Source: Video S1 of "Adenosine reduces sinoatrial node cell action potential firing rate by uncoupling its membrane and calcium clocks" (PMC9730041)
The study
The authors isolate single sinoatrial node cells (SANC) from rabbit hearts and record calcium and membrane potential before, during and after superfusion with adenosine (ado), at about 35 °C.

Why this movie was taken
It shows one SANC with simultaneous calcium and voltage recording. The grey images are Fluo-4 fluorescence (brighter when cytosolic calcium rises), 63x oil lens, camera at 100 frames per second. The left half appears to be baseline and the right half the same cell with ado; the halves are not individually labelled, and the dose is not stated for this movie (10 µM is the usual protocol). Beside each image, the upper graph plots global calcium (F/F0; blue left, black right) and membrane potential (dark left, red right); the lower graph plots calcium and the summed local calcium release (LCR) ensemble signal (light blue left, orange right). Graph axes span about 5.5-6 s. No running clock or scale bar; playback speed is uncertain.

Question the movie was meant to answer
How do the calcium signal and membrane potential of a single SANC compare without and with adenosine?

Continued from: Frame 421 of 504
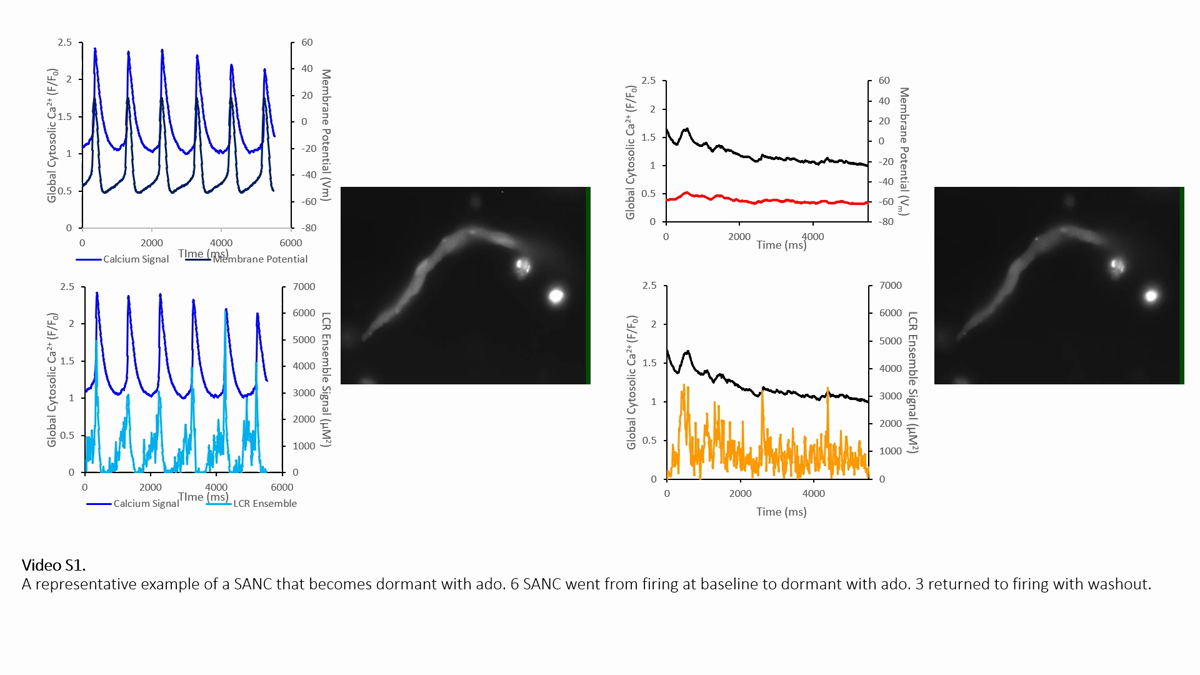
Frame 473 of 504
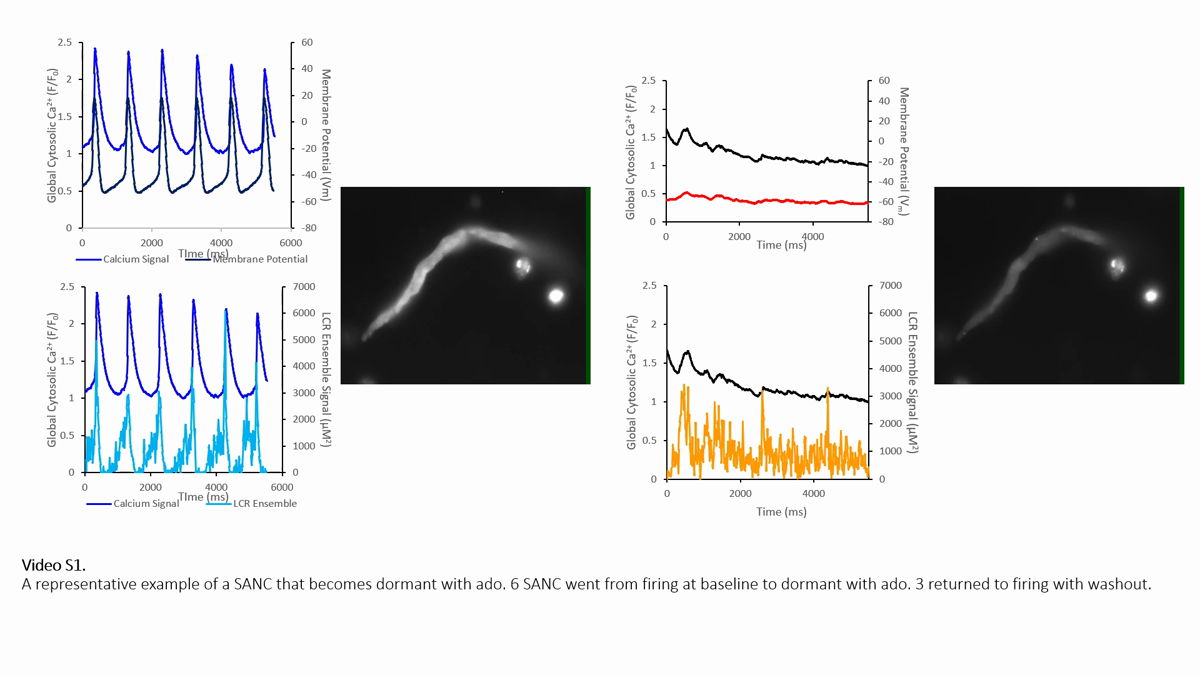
The baseline cell completes its diastole and fires a sixth time, again releasing calcium along its whole visible length. Fluo-4 falls to its diastolic low near frame 437, then local releases build. The favoured upper-arm spot and the bend fire near frames 439-441, and a large release just past the bend peaks near frame 452 and lasts about 0.2 s in all. Several sites on the long arm and upper arm follow at 464-466. By frame 473 the cell is bright and mottled, including the faint stretch beyond the bend. This is about 87 frames after the fifth rise, so the rhythm holds although the trace gives this beat the lowest peak, about 2.1.

The large release at frame 452, near 4.95 s, matches a burst near 3000 in the LCR trace about 0.3 s before the upstroke. The burst is similar in size to the failed surges in the adenosine trace, and it does not fire the cell at once either. Burst size alone therefore does not decide the outcome: the baseline cell probably succeeds because release continues at other sites while the membrane is already depolarising, letting exchanger and calcium currents add up.

The adenosine image, still a replay, shows no beat, and its trace has no such voltage ramp.

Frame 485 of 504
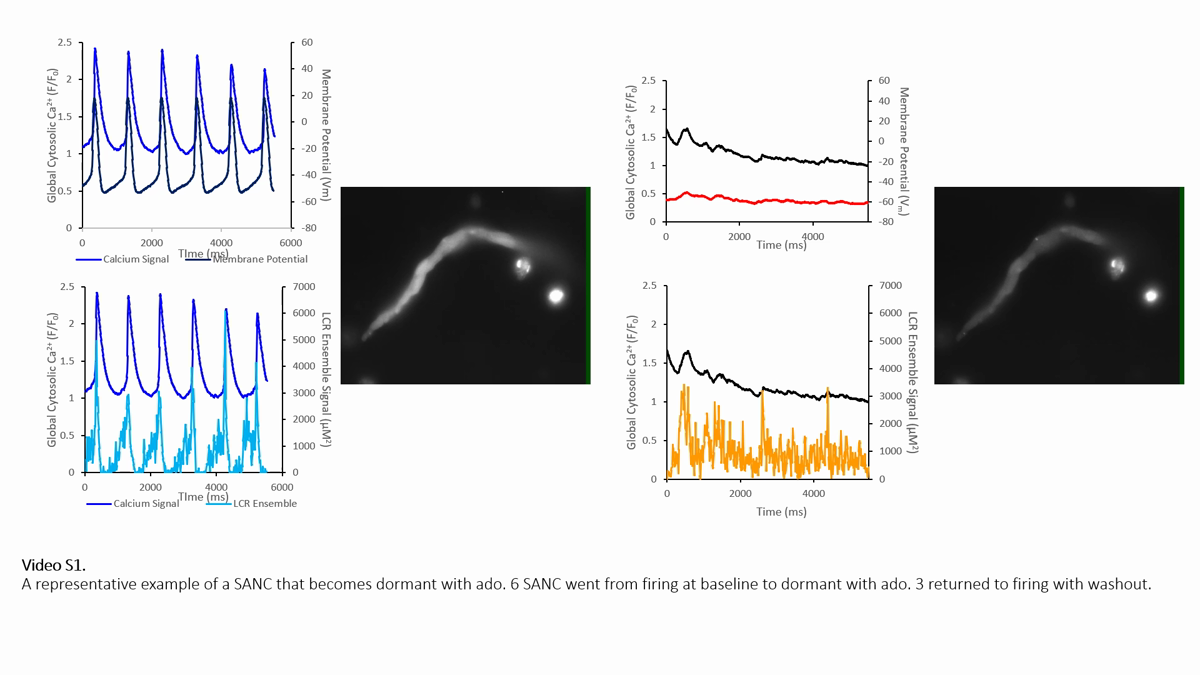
The baseline cell passes the peak of its sixth calcium transient, and removal overtakes release. Fluo-4 is brightest near frame 475, then dims along the whole visible length by frame 485, while its mottling smooths out as in earlier beats. At 11 ms per frame the peak falls at about 5.2 s, matching the last trace peak. The transient in the image is now about 18% smaller than the first, while the neighbouring bodies have faded by only about 8%, so bleaching probably explains part of the loss but not all. Voltage still spikes to a similar height, so the rest probably reflects less store calcium or weaker coupling between calcium entry and release, rather than a failing action potential.

The adenosine image continues its replay and shows no beat. The caption reports that three of six dormant cells fired again after washout, so dormancy can be reversible, as expected if receptor signalling holds the membrane down rather than damage. The other three may have washed out incompletely or run down, and the caption does not say which group includes this cell.

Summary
Pacemaker cells couple two oscillators. Ryanodine receptors release local calcium in diastole, and sodium-calcium exchange turns it into inward current. With the funny current and calcium channels, this brings the membrane to threshold. The action potential triggers cell-wide release, then SERCA and the exchanger clear the calcium. The currents come from other work; the movie shows the calcium and the voltage outcome.

At baseline the cell fires six times. Fluo-4 brightens along its whole visible length around frames 29, 117, 205, 297, 385 and 473, about 0.3, 1.3, 2.3, 3.3, 4.2 and 5.2 s at roughly 11 ms per frame, a timescale inferred from the traces. Each rise takes about 30 ms without a travelling front, and half of it is cleared in about 150 ms. LCRs are visible before each beat, and in the five complete diastoles they crowd into the last 0.2-0.3 s, as voltage climbs from about -53 mV (for example frames 98-113, 189-202, 280-294 and 439-466).

With adenosine the cell stays dormant. Voltage settles near -60 mV after early humps, and the calcium trace drifts down. LCRs continue in the image, but singly, less often than in baseline diastole and without a beat-locked pattern (for example frames 6, 56, 124, 143, 210 and 310). A1-Gi signalling through GIRK opening and lower cAMP probably explains this, but was not measured. In guinea pig SANC that are dormant without drug, LCRs are also small and disorganised, although those cells rest near -40 mV [PMC8063038].

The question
The movie answers clearly for this cell, provided the unlabelled halves are baseline and adenosine, as the caption implies. Without adenosine, regular action potentials accompany cell-wide transients reaching F/F0 2.1-2.4. With it, both are absent, while local release persists. Frames 29, 117, 205 and 297 show the contrast best; frames 124 and 310 show local release with adenosine, and 113, 202 and 452 show it at baseline.

The mechanism is answered only partly. The adenosine clip restarts at frame 395, so it spans the first four baseline beats and the start of the fifth. Its brightness also does not follow its plotted calcium trace, so image and trace cannot be paired moment by moment. Separate F/F0 normalisation may make absolute calcium levels hard to compare. Washout is not shown, so reversibility in this cell remains unknown.

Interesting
1. In the adenosine trace, an early LCR surge (about 0.5 s) coincides with calcium and voltage humps, but no spike. The dormant cell may still couple calcium to voltage below threshold. I am fairly sure of the coincidence, but not of which comes first. Test: clamp voltage and look for exchanger current during surges; block GIRK with tertiapin-Q.

2. The same places release repeatedly: the upper long arm at baseline frames 100, 286, 359 and 439 and adenosine frame 286, and the bend at baseline frames 113 and 280 and adenosine frames 124 and 310. Adenosine may leave favoured sites working but uncoupled from each other. Confidence is moderate. Test: map release sites before and during adenosine, then stain ryanodine receptors in the same cell.

3. Baseline transients shrink by about 18% in the image while spike height holds; neighbouring bodies fade by about 8%, so bleaching explains only part. Store calcium may be falling, or release coupling weakening. Test: apply rapid caffeine pulses to measure store load, record longer, and vary illumination.

4. Transients begin mottled and then smooth faster than they dim, as at frames 297-309, 387-395 and 473-485. Release sites are probably uneven, with diffusion evening out the calcium. Confidence is moderate, because thickness and blur also contribute. Test: fast confocal line scans on uncompressed data.

